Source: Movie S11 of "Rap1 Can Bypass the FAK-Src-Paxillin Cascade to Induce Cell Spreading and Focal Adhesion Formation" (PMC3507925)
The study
The authors replate human A549 lung carcinoma cells that stably express Epac1 onto fibronectin-coated glass, film them live, and measure their area and shape. They test what the small GTPase Rap1, switched on through Epac1 by the drug 007, and the kinase Src, blocked by the inhibitor PP2, do in this process.

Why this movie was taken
It is the condition without 007, in which PP2 (20 µM) is added partway through filming; a companion movie shows the same with 007. Cells express GFP-Lifeact, which labels F-actin (shown in greyscale; brightness differs between cells). Single panel, widefield epifluorescence, 20× objective, many cells in the field. One frame every 5 min; the printed clock counts from about plating and runs from 30 to 390 min. PP2 is added after about 2.5 h of filming, marked by a blank frame. Scale bar 10 µm according to the caption.

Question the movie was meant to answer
How do the area and shape of cells on fibronectin without 007 behave over time, before and after the Src inhibitor is added?

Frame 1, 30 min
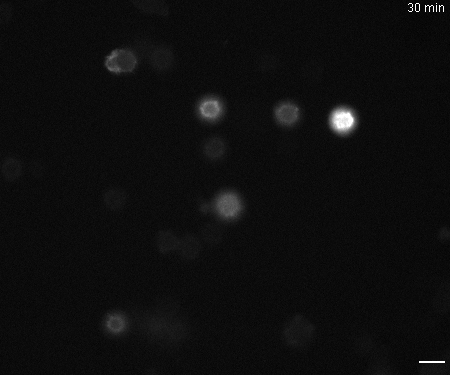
These A549 lung carcinoma cells are at an early stage of attaching to fibronectin after being replated. Integrins bind the fibronectin, cluster and recruit talin and other adaptors that link them to actin. From other work, Arp2/3-driven polymerisation then pushes the membrane outward, while myosin II contraction pulls against the new adhesions. Src family kinases, working with FAK, phosphorylate paxillin and p130Cas, which promotes Rac activity and protrusion but also adhesion turnover. Rap1 activated through Epac1 favours integrin function and spreading. Without 007, Epac1 is not being driven by the drug, so this movie tests what cells do with basal Rap1 activity, and whether their area and shape depend on continuing Src activity once PP2 arrives.

At 30 min most cells have barely spread. Lifeact marks F-actin as a rough cortical rim around compact, nearly circular cells, several of which have a blurred halo because they still stand tall above the focal plane. One cell at the upper left is probably further along, as its F-actin is concentrated in an irregular, ruffle-like edge on one side. No stress fibres or long protrusions are resolved. Brightness differences mostly reflect reporter expression and cell height, so they do not rank cells by actin content.

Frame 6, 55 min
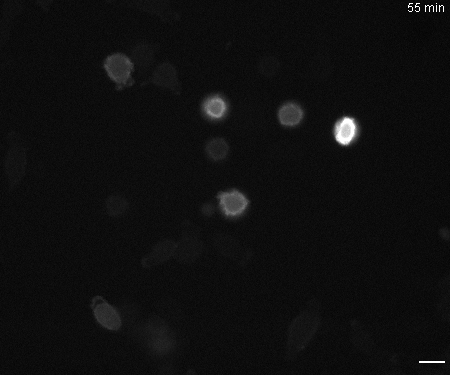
Without 007, spreading starts unevenly from cell to cell, and several cells break their symmetry before gaining much area. The small round cell near the bottom left becomes oval by 45 min and carries a thin F-actin-edged ruffle at one end that persists to 55 min. This suggests that protrusion, probably driven by Rac and Arp2/3, has become confined to one pole. Two dim neighbours, at the left edge and at the bottom, also stretch into spindles.

The upper-left cell's ruffles move from one flank to two sites at 45 min, then mainly to its lower side. Its protrusions probably fail to stabilise on new adhesions, although adhesions are not labelled here. The central cell loses its halo as it flattens and grows small angular protrusions, while the brightest cell becomes oval. The round cells above the central cell barely spread, keeping a cortical ring. Src has not yet been inhibited, so this variability belongs to the baseline.

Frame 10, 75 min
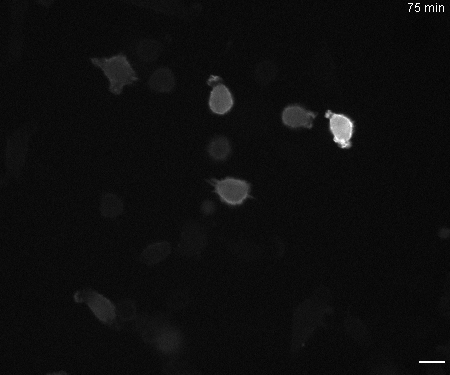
Symmetry breaking now reaches cells that had lagged, and it again comes before any large gain in area. The round cell at the top of the central column pushes out an F-actin-rich lobe at 60 min, which by 75 min is a narrow stalk with a ruffled tip on an oval body. Its round neighbour concentrates F-actin on one side at 65 min, then protrudes there. The brightest cell ruffles at both ends. Actin assembly is probably focused at a few sites while cortical tension keeps the rest of the cell compact. The loss of halos suggests these cells are flattening.

The central cell instead extends thin spikes from opposite ends, perhaps filopodia or retraction fibres. The upper-left cell becomes angular, as if held at several adhesive points, and the bottom-left cell lengthens its existing protrusion, so its polarity persists. One dim cell in the central column stays round. Narrow, polarised protrusion is thus common before PP2.

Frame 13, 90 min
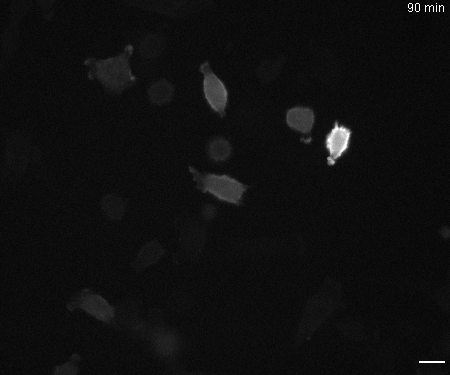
The cells are turning short-lived protrusions into a long axis, some by adding a second pole and others by losing a competing one. The top central cell keeps its ruffled stalk, grows a small protrusion at the opposite end by 85 min, and is a spindle by 90 min. Both ends probably now hold fibronectin firmly enough for tension to stretch the body between them. The central cell sends out a ragged lobe at 80 min where its spikes had been, which favours protrusive filopodia over retraction fibres at that end, and then elongates.

Its round neighbour's two protrusions separate, but only one survives, as a ruffle on a barely visible stalk. The brightest cell also loses one ruffling end and becomes spiky around its narrowed body, perhaps because retraction leaves fibres behind. Limited Rac activity, membrane or actin could explain such competition. The upper-left cell still shifts its ruffles among several corners, and the dim central cell remains round.

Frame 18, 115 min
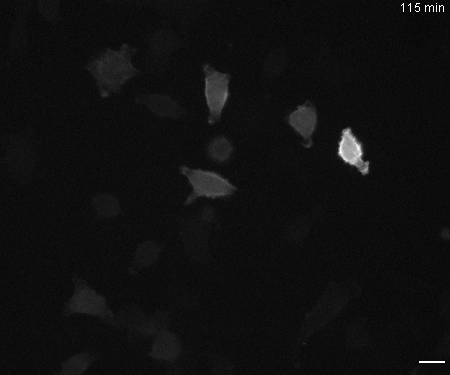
The cells keep remodelling their polarity: a pole that won earlier is not fixed, and new F-actin ruffles appear where none existed. The brightest cell draws in its ruffled lower end by 100 min and becomes compact, then protrudes from a different side of that end at 110 min and has a stalk with a ruffled tip by 115 min. Its earlier contact probably failed to hold, freeing actin and membrane for a new site.

The round neighbour shows three small protrusions by 100 min and becomes triangular, so the single surviving ruffle I described was only a temporary winner. The top central cell splits its upper pole into two corners, with an F-actin-rich edge along its flanks, probably where tension spans between adhesions. The central cell forks at its leading end while its opposite end draws in, shifting the body slightly, perhaps as early migration.

The dim round cell beside the upper-left cell elongates, but the dim central one stays round. A very dim cell right of the central column, drawn out into a long strip until 110 min, snaps back to a short body by 115 min, probably when one end lets go. PP2 is still absent, so basal signalling supports real area gain as well as turnover: the six brighter cells now cover about 1.3 to 2.1 times their 30 min outline, the upper-left cell most.

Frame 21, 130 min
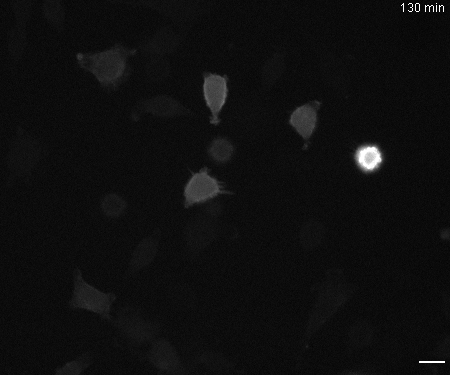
The brightest cell gives up its spread, polarised shape within about 15 minutes. It draws in its stalk by 120 min, rounds up by 125 min with fine spikes trailing over ground it had covered, and is a tall sphere with a lumpy F-actin cortex and a halo by 130 min. Adhesion loss with strong cortical contraction is likely. It could be entering mitosis, but no chromosomes are labelled; the spikes are probably retraction fibres. Its increased brightness partly reflects its new height, so it need not mean more F-actin.

The central cell also contracts: its pointed end withdraws, leaving several thin fibres, while the fork opposite fills in and then shrinks to one corner. The top central cell and the round neighbour each lose a lower ruffle and rebuild it by 130 min, whereas the upper-left cell replaces its lower corner with a side protrusion. Before PP2, then, spreading is reversible, and a dim spindle elongates as others shrink.

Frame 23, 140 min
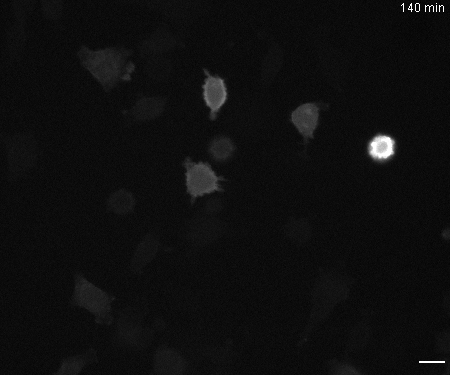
The rounded bright cell is now only loosely held to the fibronectin: it stays a tall sphere with a lumpy F-actin cortex but shifts by about two thirds of its diameter in 10 minutes, continuing the way it had begun to move while rounding, while its neighbours stay largely in place. Such movement without a visible protrusion is probably passive drift or a tug from remaining fibres, rather than crawling. Mitosis stays possible.

The top central cell also contracts. Its two upper corners collapse into one spike, its lower ruffle retracts by 135 min and returns as a blunt stub, and small spikes now line its flanks. The central cell becomes similarly spiky as it draws in its lower corner and shortens its old fibres, yet it builds a new protrusion at the opposite corner. These spikes are probably retraction fibres, though some could be filopodia.

The round neighbour's upper ruffle brightens, then thins into a faint extension. The upper-left cell rebuilds its lower corner before ruffling on one side, while the dim spindle below it withdraws one end.

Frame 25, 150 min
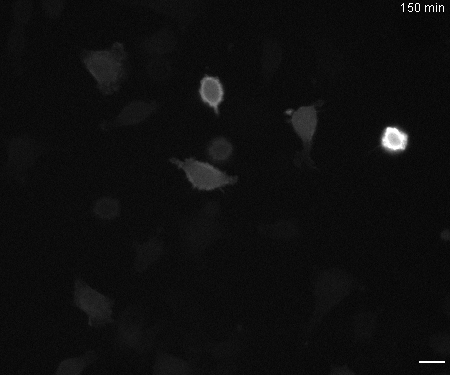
The central cell reverses its contraction within 10 minutes, so rounding before PP2 need not mean that spreading has failed. By 145 min it has ruffled protrusions at two opposite ends, and by 150 min its body is a spindle between them. One pole grows where thin fibres stood at 140 min. They may have been retraction fibres that kept contact with fibronectin and guided re-extension, or filopodia that broadened.

The round neighbour extends its lower stalk into a faint fan, which probably pulls its body into a taper, while a small F-actin-rich ruffle appears on its upper flank. The dim spindle below the upper-left cell also lengthens again, but the top central cell loses its upper spike and keeps only a narrow lower stalk.

The brightest cell moves further and becomes angular. A fine fibre trails behind it, probably a residual tether that is not pulling it forward. No cleavage furrow is visible, so mitosis remains unproven.

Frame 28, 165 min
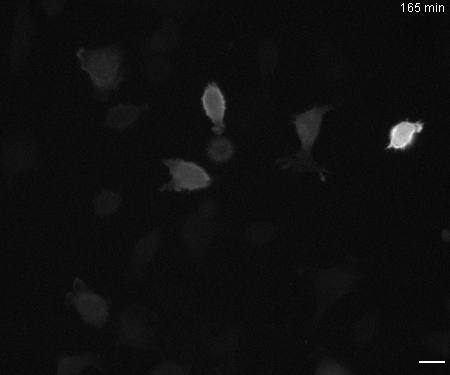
The brightest cell recovers its grip on the fibronectin without dividing, which argues against the mitosis I had kept open. It is still a tall sphere at 155 min, becomes oval by 160 min, and by 165 min has lost most of its halo, with an F-actin-rich ruffle at one end and a pointed opposite end. Its signal falls as it flattens, as expected if height contributed to the earlier brightening.

The central cell turns its two-ended spindle into a front and a rear: one end forks into two ruffled corners while the other withdraws to a smooth, blunt edge, and the body shifts toward the fork. This looks like a migration step, probably protrusion at new adhesions coupled to myosin-driven rear release.

The round neighbour widens its lower fan into two arms and swaps its upper ruffle for one at the opposite corner. The top central cell rebuilds a ruffled lower tip and shifts that way. Remodelling thus continues, with no blank frame marking PP2 yet.

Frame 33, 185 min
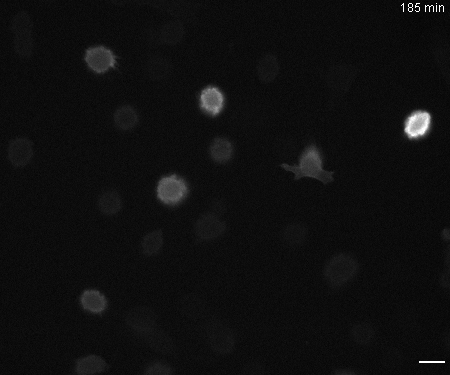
Src inhibition is followed by an abrupt, nearly synchronous collapse of cell shape. Until 175 min the baseline remodelling continues: the brightest cell lengthens behind a ruffle-tipped stalk and the upper-left cell ruffles at several corners. The blank frame marking PP2 falls between 175 and 180 min. At 180 min most cells remain elongated, though defocus hides their fine edges; by 185 min the upper-left, top central, central and bottom-left cells are compact and round, with outlines smaller by roughly a quarter to a half, as are several dim spindles. Earlier contractions hit only a few cells at once, over tens of minutes, while others kept protruding.

Losing Src signalling through p130Cas to Rac probably removes protrusive support; in other epithelial cells and fibroblasts Cas is needed to spread and build focal adhesions (PMC10435235). Reduced p190RhoGAP phosphorylation could also raise Rho-driven contraction. The persistent F-actin cortex shows that actin has not generally disassembled. The round neighbour withdraws its upper end toward its lower arms, which still hold across a concave edge, so detachment is incomplete. Disturbance from adding the drug could contribute; recovery or persistence will help distinguish these.

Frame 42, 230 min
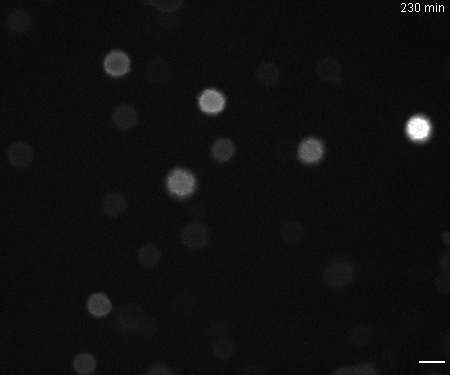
The cells fail to respread after Src inhibition: the collapse is complete by 195 min and holds through 230 min, with outlines back near their 30 min size. The round neighbour, the last clear holdout, pulls its body down to its lower arms and resorbs both within 10 minutes, so those adhesions delayed rounding but could not prevent it. Even dim cells are mostly discs.

This persistence favours sustained loss of Src-dependent signalling over a brief disturbance from adding the drug. In the companion movie with 007, most cells stay spread through the same addition, so disturbance alone is an unlikely cause unless 007 protects against it. PP2 also hits other kinases, such as the TGF-beta receptor ALK5 (PMC4654868), and there is no vehicle control here. Before PP2, the central cell respread within about 10 minutes, and the brightest within about 40.

The upper-left cell and others lose their marginal spikes, probably as the last retraction fibres detach or are resorbed. F-actin remains cortical. The round neighbour drifts nearly a diameter away from its former arms without a visible protrusion and comes up against a very dim round cell that stays put, so it is probably loosely tethered rather than migrating. The cells stay in the field, so some attachment may remain.

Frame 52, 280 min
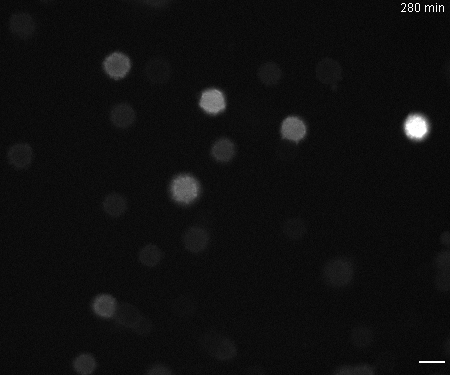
Cell area still does not recover about 100 minutes after PP2. The upper-left, central, brightest and most dim cells stay compact discs with cortical F-actin, and none forms the ruffled lobes or long stalks seen before the drug. Src-dependent signals to Rac and adhesion assembly are probably still missing, so even short-lived protrusion is lost.

The round neighbour shows that attachment can persist, perhaps to another cell. It swings about one diameter around the very dim cell it had reached, mostly by 250 min and without a leading protrusion, then nearly stops with the two still touching, while the dim cell stays in place. Small points then persist on the side facing that partner, and its edge sharpens as if it sits lower. Cell-cell adhesion probably holds it, although a tether or weak new contacts on fibronectin could contribute; the points could be retraction fibres, short filopodia or the margins of the contact.

The top central cell becomes slightly angular, perhaps held at a few spots, whereas the central cell wanders back and forth by about a third of its diameter, as if loosely held. The bottom-left cell moves against a dim neighbour and stays there, which could mean cell-cell adhesion or chance contact.

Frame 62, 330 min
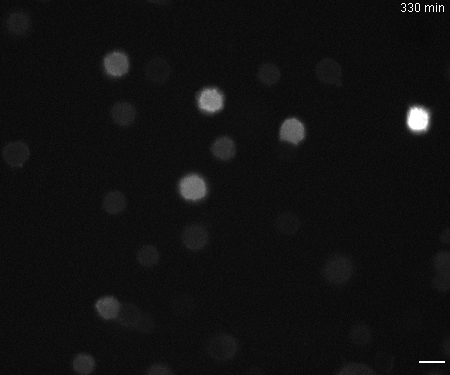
Src-inhibited cells still fail to spread about 150 minutes after PP2, but some keep or form small points of grip. The round neighbour's separate points become the corners of a short, slightly concave edge, and its body settles a little toward them. The very dim cell sits in this hollow, so cell-cell contact probably shapes the edge, perhaps together with cortical tension between weak contacts on fibronectin. These corners are tiny beside its former arms, so they look more like anchoring than renewed protrusion.

The brightest cell moves about a third of its diameter, mainly after 295 min and without a leading protrusion, so drift on loose attachment remains likely. It is round until 320 min but angular by 330 min, as is the bottom-left cell, which still touches its dim neighbour. Local adhesion or uneven cortical contraction could produce these corners. The central cell also shifts, mostly by 290 min, and its halo shrinks without area gain, perhaps because it sits lower. Residual adhesion thus seems insufficient to restore protrusion.

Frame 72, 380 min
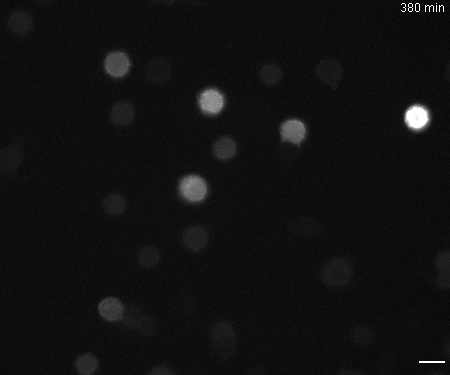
A few dim cells regain some elongation about 200 minutes after PP2, while most cells stay rounded. The left-edge cell is a disc with a few small points until about 355 min, turns angular by 360 min, then enlarges and fades, and by 380 min is a faint, irregular shape with thin corners, as expected if it flattens. A dim cell right of the central column becomes oval from about 355 min. Residual Src activity, Src-independent adhesion or fading inhibition could allow this, but no large ruffles or stalks return.

Two dim cells in contact near the bottom behave differently: the brighter one swings around its dimmer partner, so their joint oval outline reflects overlap and turning of the pair rather than elongation of one cell.

The brightest cell's corners change until about 360 min and it is round again by 380 min, so those grips were probably temporary or reflected passing cortical unevenness. The bottom-left cell stays slightly angular where it meets its dim neighbour. The upper-left, top central and central cells gain no clear area.

The round neighbour's concave edge deepens between two sharper points that still flank the very dim cell, so their contact persists.

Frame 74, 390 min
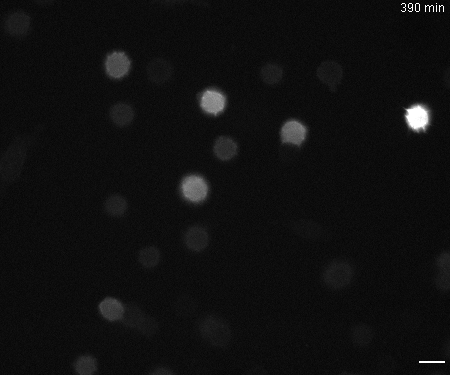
The brightest rounded cell puts out fine surface protrusions about 210 minutes after PP2, and two dim cells elongate further, but most still do not spread. The brightest cell has an almost smooth margin at 385 min and carries several F-actin-containing spikes by 390 min. Its body has not shrunk and the focus looks no sharper than in the frames just before, which favours new filopodia over retraction fibres or a focus shift, although one frame cannot show whether they last. The upper-left cell's finely bumpy margin and the top central cell's small points came and went earlier too. Formin-driven actin bundles could form such spikes without the Src-supported Rac activity needed for broad ruffles.

The left-edge cell goes from a broad, irregular shape to a tapered spindle, and the dim cell right of the central column develops thin ends, so their elongation persists. The paired dim cells near the bottom keep turning around each other, which changes the tilt of their joint outline.

Without 007, then, cells remodel narrow protrusions and gain area unevenly, and after PP2 they round up together with only limited late recovery.

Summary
Integrins hold these A549 cells on fibronectin while actin assembly pushes protrusions out and cortical contraction pulls them back. Src probably supports protrusion and adhesion turnover through p130Cas and Rac. At 30 min most cells are compact discs with an F-actin cortex. From about 45 min they break symmetry, and by 115 min many are spindles or angular cells with ruffle-tipped stalks. Their poles keep competing and being replaced. Single cells also contract and respread: the central cell does so by 150 min, the brightest rounds and recovers between about 120 and 165 min, and a very dim cell right of the central column shortens at 115 min and is a spindle again by 150 min. A dim central cell never spreads.

PP2 arrives between 175 and 180 min. Most cells lose their shape by 185 min, and the last clear holdout rounds by 195 min. F-actin stays cortical, so rounding probably reflects lost protrusive support and adhesion, with contraction prevailing. Most cells remain discs through 390 min. Some settle against a neighbouring cell, the brightest grows fine spikes in the last frame, and two dim cells have elongated.

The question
Without 007, cells gain area unevenly: the outlines of the six brighter cells reach about 1.3 to 2.1 times their 30 min size by 115 min, while their margins become irregular through narrow, unstable protrusions (115 and 150 min). After PP2, outlines fall back to within about 15% of their 30 min size and cells become nearly circular (185 to 200 min), with no area recovery in these cells by 280 or 390 min. The movie therefore answers clearly for shape and for the direction of area change. The exact size of the change is less certain, because few cells were measured, stalks are faint and the halo of tall cells inflates the starting outline. Attributing the collapse to Src is partial: there is no vehicle control, and PP2 hits other kinases. The companion movie with 007 helps. Most of its cells stay spread through the same addition, one rounds and later re-elongates, and scrambled-siRNA cells without PP2 also mostly stay spread to 210 min. Adding medium alone is thus an unlikely cause, and 007 appears to make spreading resist PP2.

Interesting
1. Cells round and respread spontaneously before PP2. The brightest cell does so without dividing, whereas a rounded cell in the scrambled-siRNA movie splits in two about 35 min after rounding. This could reflect pulses of Rho-driven contraction outrunning weak adhesions. I am confident of the event, not the cause. Imaging paxillin with a RhoA sensor, and blocking ROCK, would test it.

2. Spikes appear on the rounded brightest cell at 390 min without broad ruffles. Filopodia made by formins might need less Src activity than Rac-driven ruffles; in another movie of the study, a cell plated in PP2 without 007 stays round and spiky for 3 h, which fits. Confidence is moderate that the spikes are real, as focus does not visibly change, but low on cause and persistence. Confocal imaging with SMIFH2, which also inhibits some myosins, or preferably formin knockdown would help.

3. Two dim cells elongate after about 355 min while brighter ones stay round. Recovery could depend on residual Src activity, fading PP2 or less Lifeact. The elongation is clear for the left-edge cell; the link with brightness is weak, given so few cells. Fresh PP2, phospho-Src staining and sorting cells by Lifeact level would separate these.

